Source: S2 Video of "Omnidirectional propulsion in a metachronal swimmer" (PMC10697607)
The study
The authors film freely swimming comb jellies (Bolinopsis vitrea, wild-caught in Bermuda, body about 8 mm long) with three synchronised orthogonal high-speed cameras, track them in 3D, and combine this with a mathematical model of swimming driven by eight rows of beating paddles (ctenes).

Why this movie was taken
It is one of four example recordings, each illustrating a way the animal uses its ctene rows; this one is an example of a turn. No treatment or external stimulus. Three greyscale panels (top left, top right, bottom left) show the same animal from the three cameras. Circles mark tracked points: red, apical organ; blue and green, the two tentacular bulbs. Swimming with the lobes in front is called forward, with the apical organ in front backward. Bottom right: beat frequency (Hz) against time, with blue dots, black curves and a red dashed line at the current time; dots and curves are not explained, probably measurements and fits. Filmed at 600 frames/s; plot runs 0 to 2.5 s, so about 8 ms per movie frame. No scale bar; filmed volume 30 mm per side.

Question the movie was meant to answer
How do the animal's position and orientation change over time, and which ctene rows beat, and how fast, as it moves?

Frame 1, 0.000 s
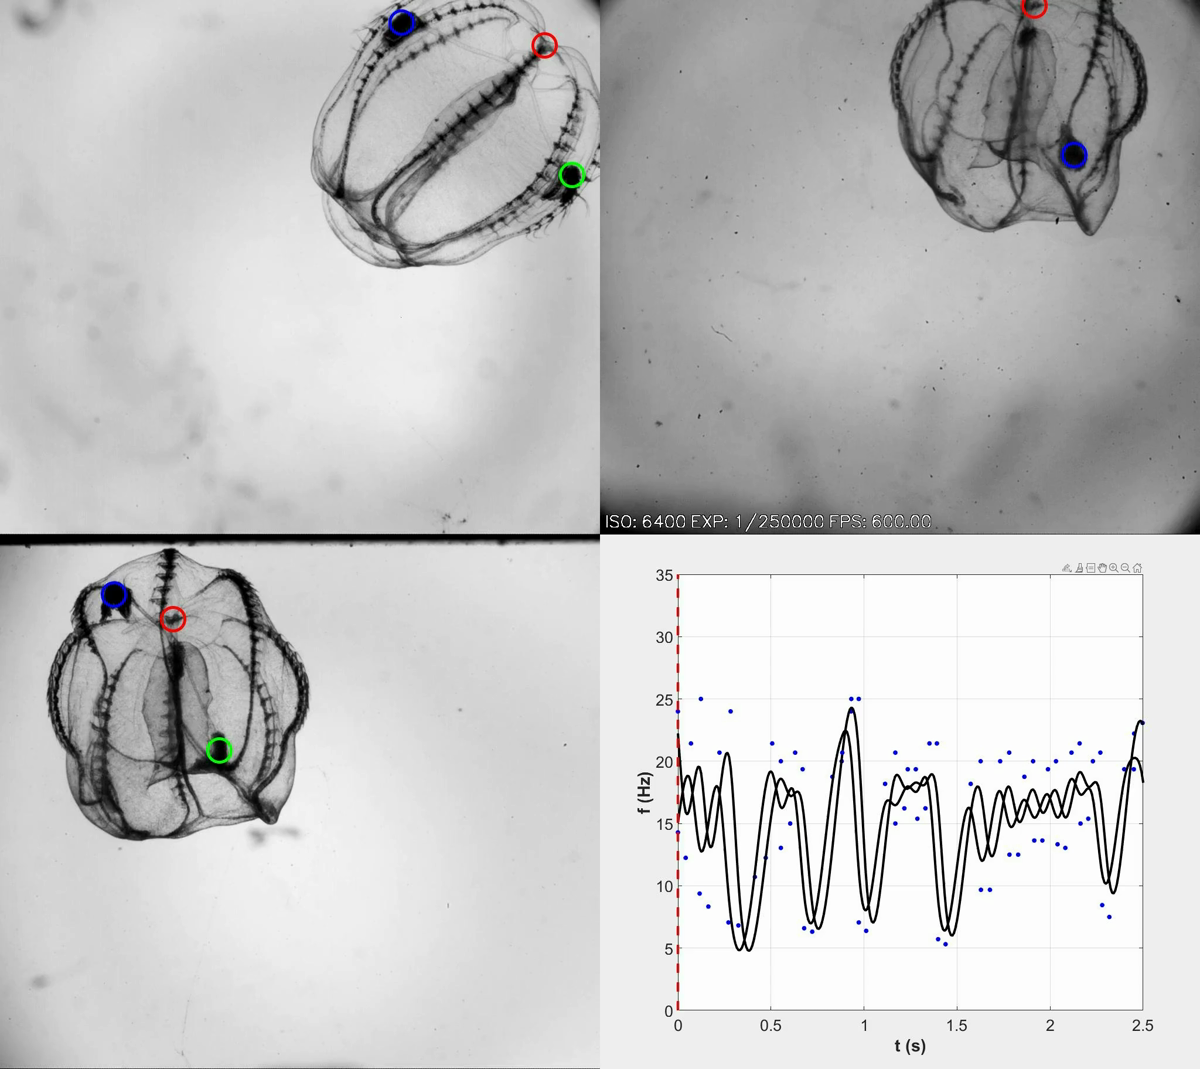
This is a lobate comb jelly, a gelatinous animal that swims by cilia alone. Its eight ctene rows run from near the apical organ toward the mouth and lobes, and each ctene is a paddle of many thousands of fused cilia. In ctenophores generally, the apical organ senses gravity and paces the rows, while neighbouring ctenes beat slightly out of step, so metachronal waves travel along each row. Power strokes usually push water toward the apical end and drive the animal lobes-first. Steering comes from unequal beating: rows on one side that beat faster or alone produce a torque. The recording tests how such imbalance turns the body.

Here the body is rounded and the lobes look drawn in, with the apical organ uppermost and the long axis tilted. The ctenes stand as evenly spaced ticks on rows seen face-on and as a serrated fringe on those in profile; the flattened pharynx runs down the middle, between the two tentacular bulbs. The measured beat starts fast, at roughly 14 to 24 Hz, and the plot shows it later dipping repeatedly to about 5 to 10 Hz. A single frame cannot show which rows are beating or which way the animal is moving, and the plot does not name its rows.

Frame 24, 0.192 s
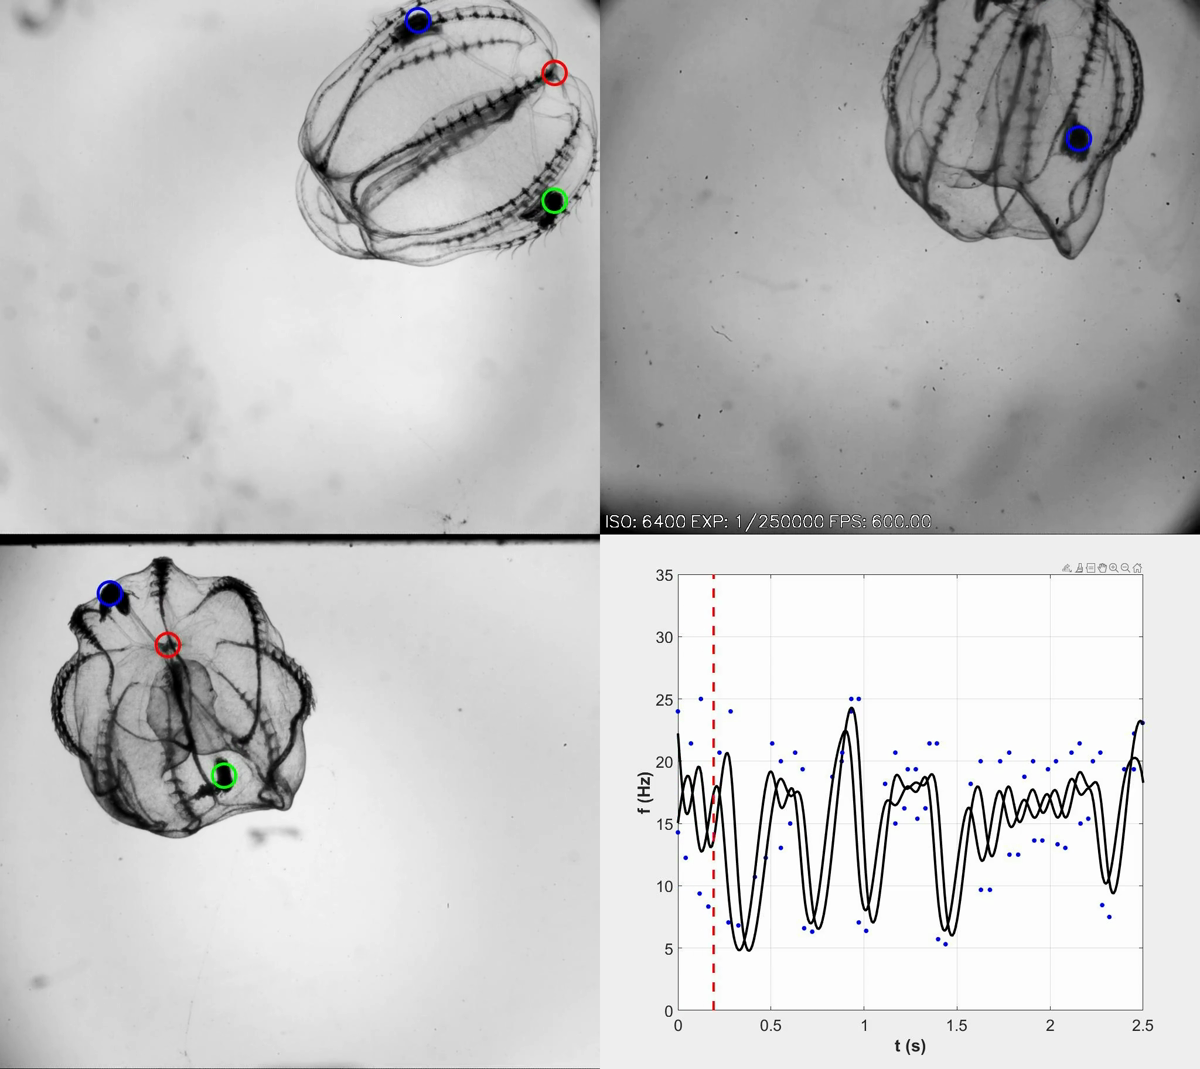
The animal is turning, pivoting rather than travelling. Combining the three views, the body rotates about 12° in 0.19 s (near 65°/s), while the midpoint between the bulbs shifts less than half as far as the apical organ. The apical organ tips toward a flank about 45° round from the green bulb, so the turn lies as much across the plane of the two bulbs as within it.

The bulb marked green moves about twice as far as the blue one, so the pivot lies on the blue side. That fits rows on the green flank pushing water apically and driving that flank lobes-first. Ctenes on the row outlining that flank and on its neighbour beat repeatedly, in waves that start near the apical organ and run orally. Such waves normally travel against the power stroke (PMC7576154), which fits lobes-first thrust. Away from this flank, ctenes mostly stay folded, though one row in a second view lifts briefly between about 0.1 and 0.2 s. That looks like a single isolated stroke rather than drive.

Successive plotted points jump between about 8 and 25 Hz, so short and long beats alternate although the curves stay mostly between 13 and 20 Hz. Several strokes sum into a steady rotation, probably smoothed by body inertia.

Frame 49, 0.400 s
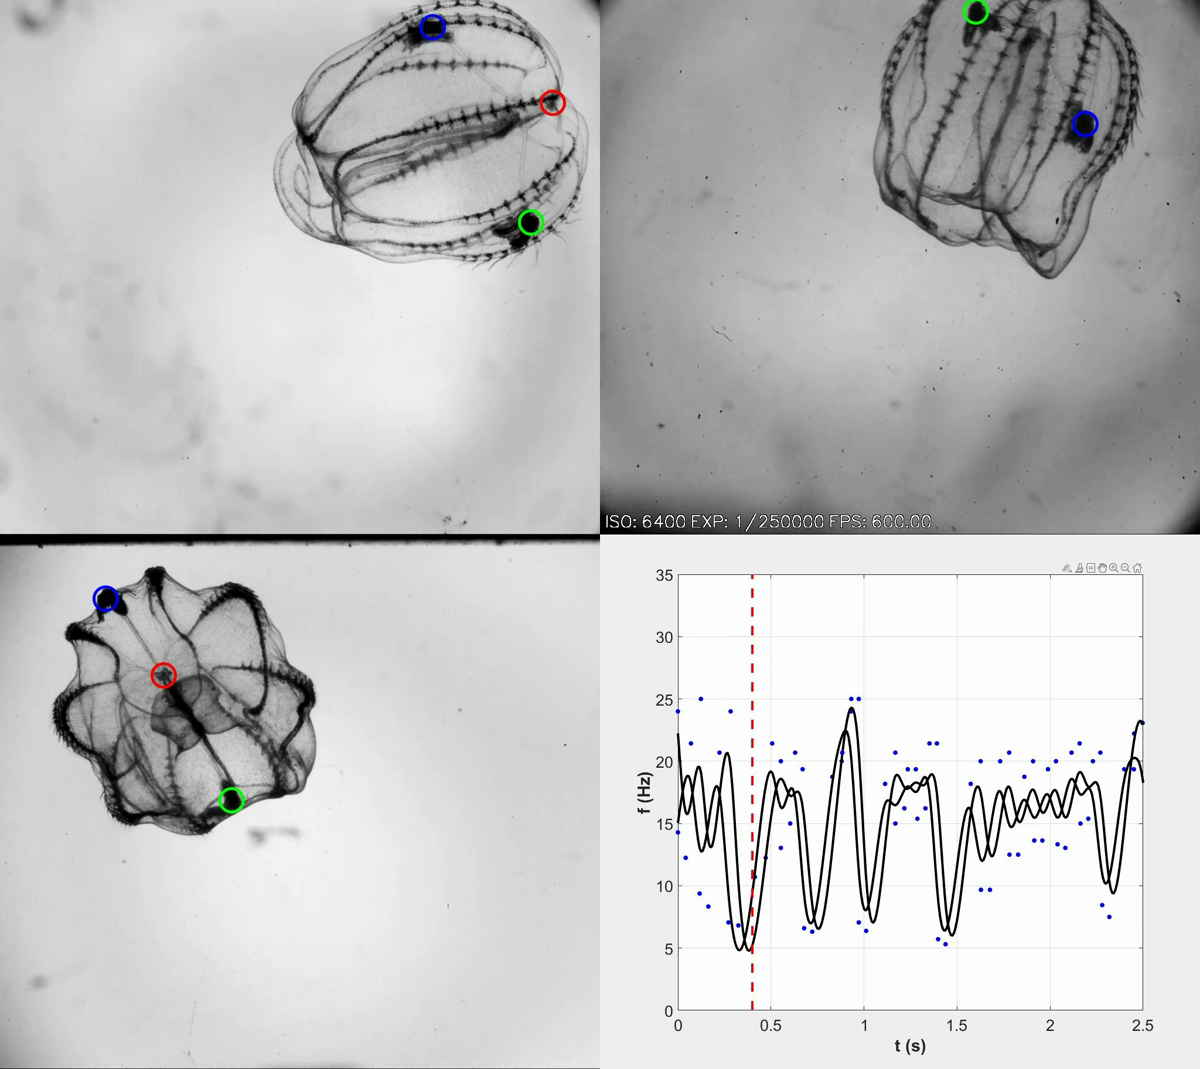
The animal keeps turning through the first pause in its beat. Averaged over the interval the body rotates about 14° (65–70°/s), as before, although the rate may dip briefly toward 50°/s near 0.4 s, close to the measurement error. The plotted points show what the lull is: each series contains one long beat of about 0.14 s, starting near 0.27 and 0.32 s (about 7 Hz). The curves' fall to 5 Hz overshoots the points. Waves along the green-flank row stop for that time, so the body probably coasts on inertia.

In the near end-on view the line joining the bulbs barely turns while the apical organ swings across the animal, so the body tips with only slow spin (about 14°/s). The tip still lies about halfway between the bulb plane and the plane across it.

Two neighbouring rows beside the green bulb do the repeated beating. Around 0.29–0.38 s, as they pause, two rows next to the blue bulb on the same side of the body lift their ctenes once and fold again. This looks like a single stroke by rows that otherwise rest, so the rest of the body is not strictly silent.

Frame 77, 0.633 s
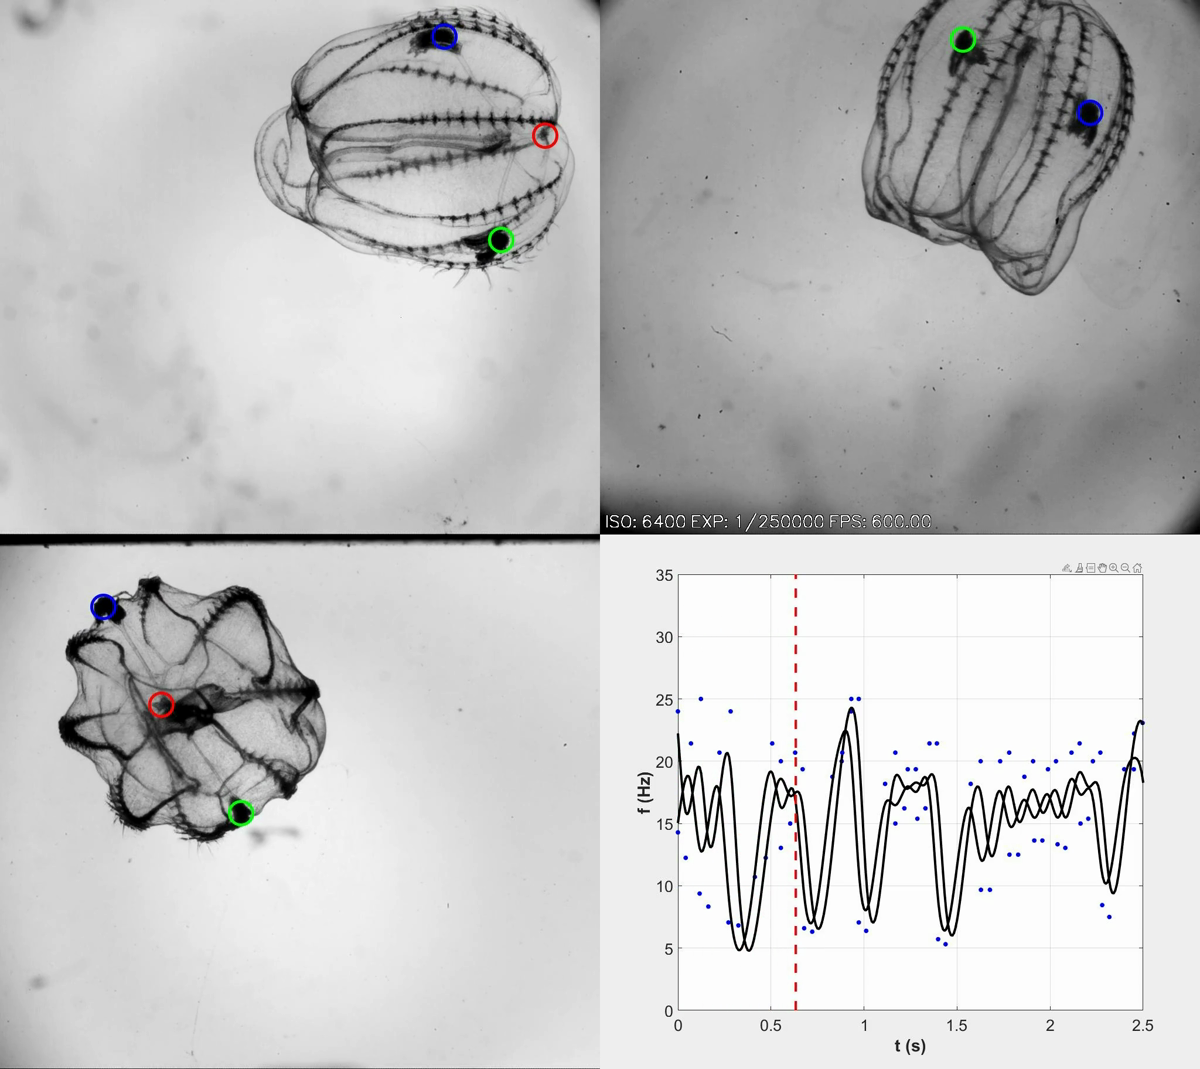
The animal keeps tipping its long axis at much the same rate once the beat resumes, so torque and drag seem close to balance. The plotted curves climb from about 5 Hz to 16–19 Hz by 0.5 s and hold there, while the body turns another 15° (about 65°/s), perhaps recovering slightly from a brief dip near 0.4 s.

The two bulbs move opposite ways along the body: the green one goes orally, and the blue one shifts less, toward the apical end. The pivot therefore lies on the blue side, away from the beating flank. The midpoint between the bulbs drifts only a little. In the near end-on view the pharynx foreshortens behind the apical organ and the bulb line turns only about 2°, so spin is slow beside the tip.

Two adjacent rows on one side of the green bulb carry wave after wave from the apical end orally. They belong to one quadrant of the body, and the apical organ tips toward the flank they occupy, as expected if they supply most of the torque. In ctenophores each quadrant has its own pacemaking balancer cluster (PMC12912722), so driving one quadrant is a natural way to turn. The rows that lifted near the blue bulb during the pause are folded again, and most others stay folded, apart from ctenes starting to rise beside the blue bulb at the very end.

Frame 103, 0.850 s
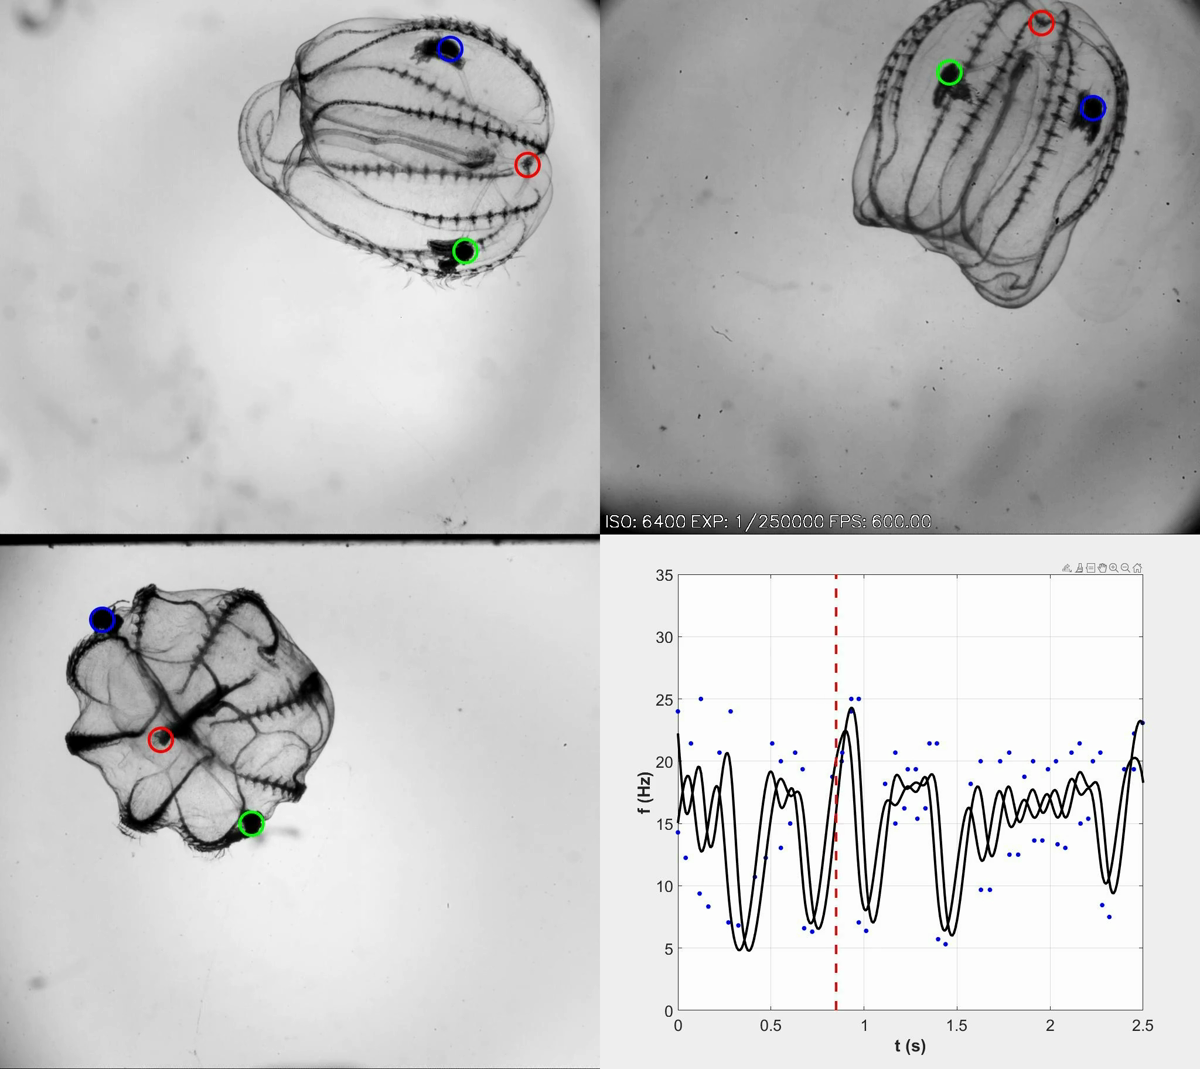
The animal rides through a second pause in its beat and keeps turning. In each plotted series one beat stretches to about 0.15 s, starting near 0.68 and 0.72 s (6–7 Hz), and the next are near 20 Hz again. The body still rotates about 16° (near 75°/s), without a visible jump as the beat returns. Waves on the green-flank row are absent during the long beat, so inertia probably carries the body across it.

The green bulb still sweeps orally while the blue one barely shifts. The midpoint between the bulbs now advances orally faster than before, so a lobes-first drift accompanies the pivot. In the near end-on view the apical organ passes between the bulbs, whose line hardly rotates.

As the two driving rows pause, resting rows stir again. Ctenes on a row beside the blue bulb lift in a single wave between about 0.62 and 0.77 s, travelling orally, and rows elsewhere, including the far side of the green bulb, lift once by about 0.8 s. A second pause accompanied by isolated strokes elsewhere suggests a shared event in the pacing system, though two examples could be coincidence.

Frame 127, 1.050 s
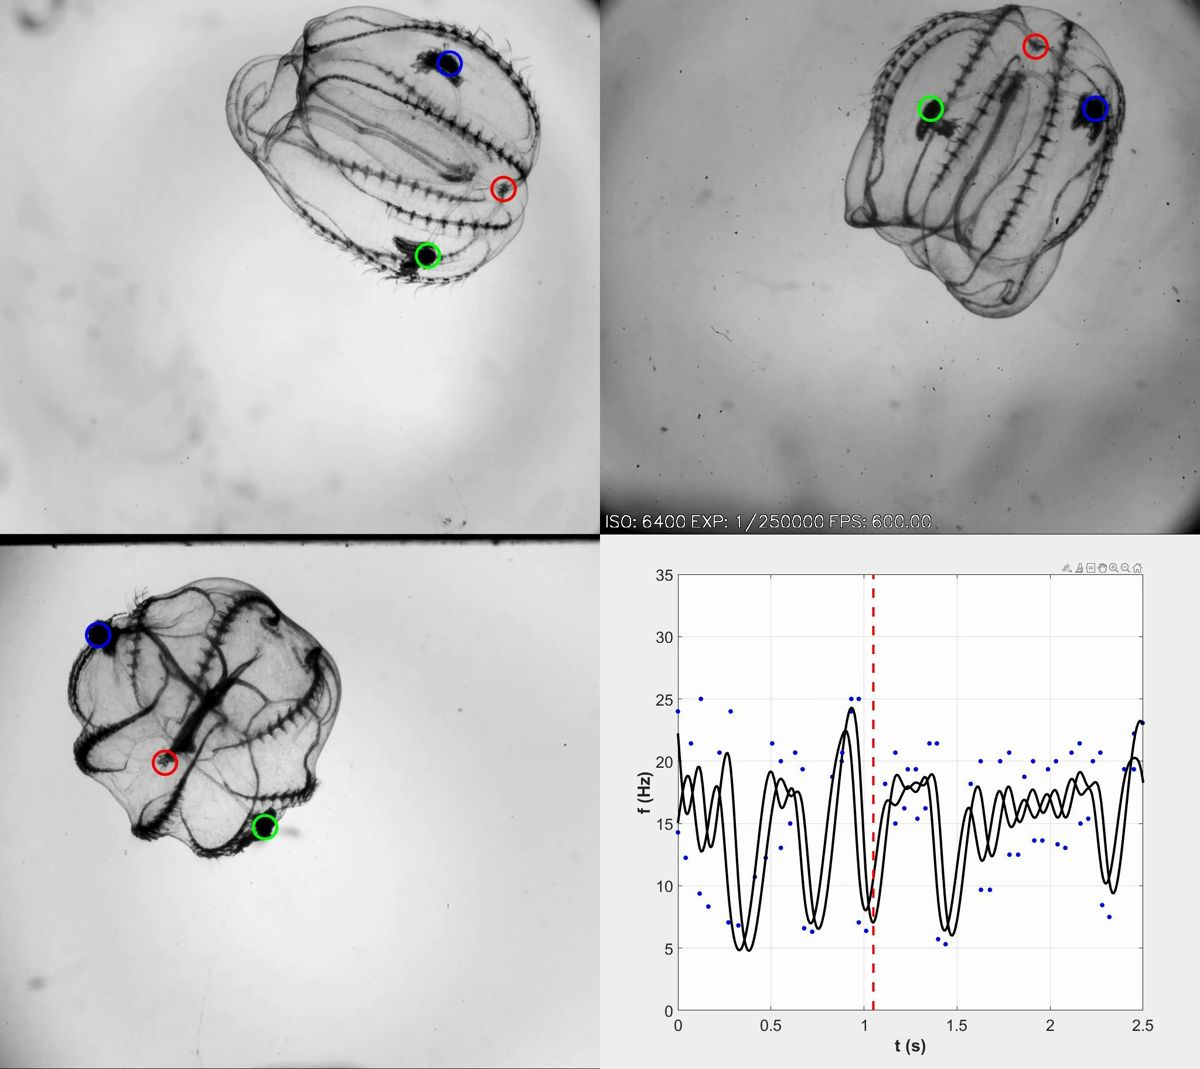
The animal holds its turn while its measured beat first surges and then pauses a third time. Successive points reach 25 Hz near 0.93 s, then each series contains one long beat of about 0.15 s starting at 0.97 and 1.01 s (6–7 Hz), some 0.3 s after the second pause. The body rotates about 12° (60–64°/s), without visible jumps.

The green bulb again sweeps orally, while the blue one moves mainly sideways and slightly apically. The midpoint between them shifts by roughly half the green bulb's travel, so the pivot carries clearer lobes-first translation. The bulb line also turns about 5° in the near end-on view, mostly from the changing tilt, since spin stays near 9°/s.

The driving pair beside the green bulb beats until the pause. Then other rows lift once: one on the far side of the green bulb from about 0.95 s, and one beside the blue bulb from about 0.98 s, whose wave is moving orally as the interval ends. For the third time isolated strokes elsewhere coincide with the pair's long beat, strengthening the link between the two. The turn looks like one quadrant driven repeatedly while the other rows fire only occasionally.

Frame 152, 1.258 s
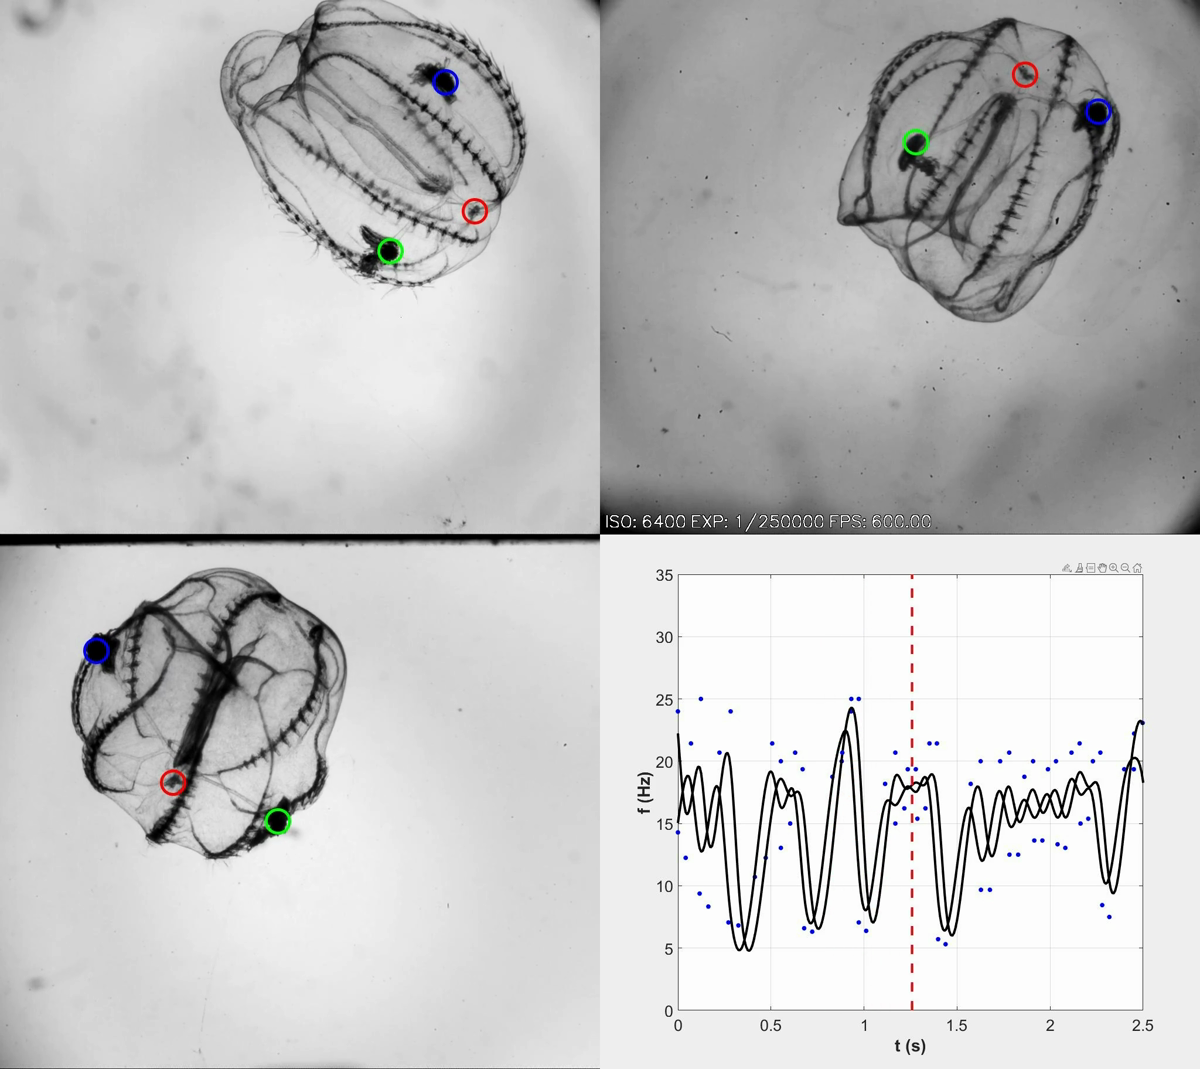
The animal keeps turning at its established rate as the measured beat recovers and steadies: the plotted curves climb from about 7–8 Hz to 17–19 Hz by roughly 1.15 s and hold there. The body rotates about 13° (62–66°/s), again without a visible jump. Steady turning across both the pause and the recovery fits a body whose inertia averages out single strokes.

The green bulb sweeps orally about twice as far as the blue one moves, which is mainly sideways. The midpoint shifts by over half the green bulb's travel, so the animal follows a tight arc lobes-first. In the near end-on view the bulb line turns about 6° and the apical organ moves off it, as expected of a tip that lies partly across the bulb plane.

The two rows beside the green bulb resume repeated waves. The single wave on the row beside the blue bulb, begun during the pause, runs orally and dies out by about 1.15 s. It takes nearly 0.2 s to travel the row, roughly twice as long as a wave on the driving row. After that the blue-side profile row lies folded, so it fired once rather than beating weakly throughout.

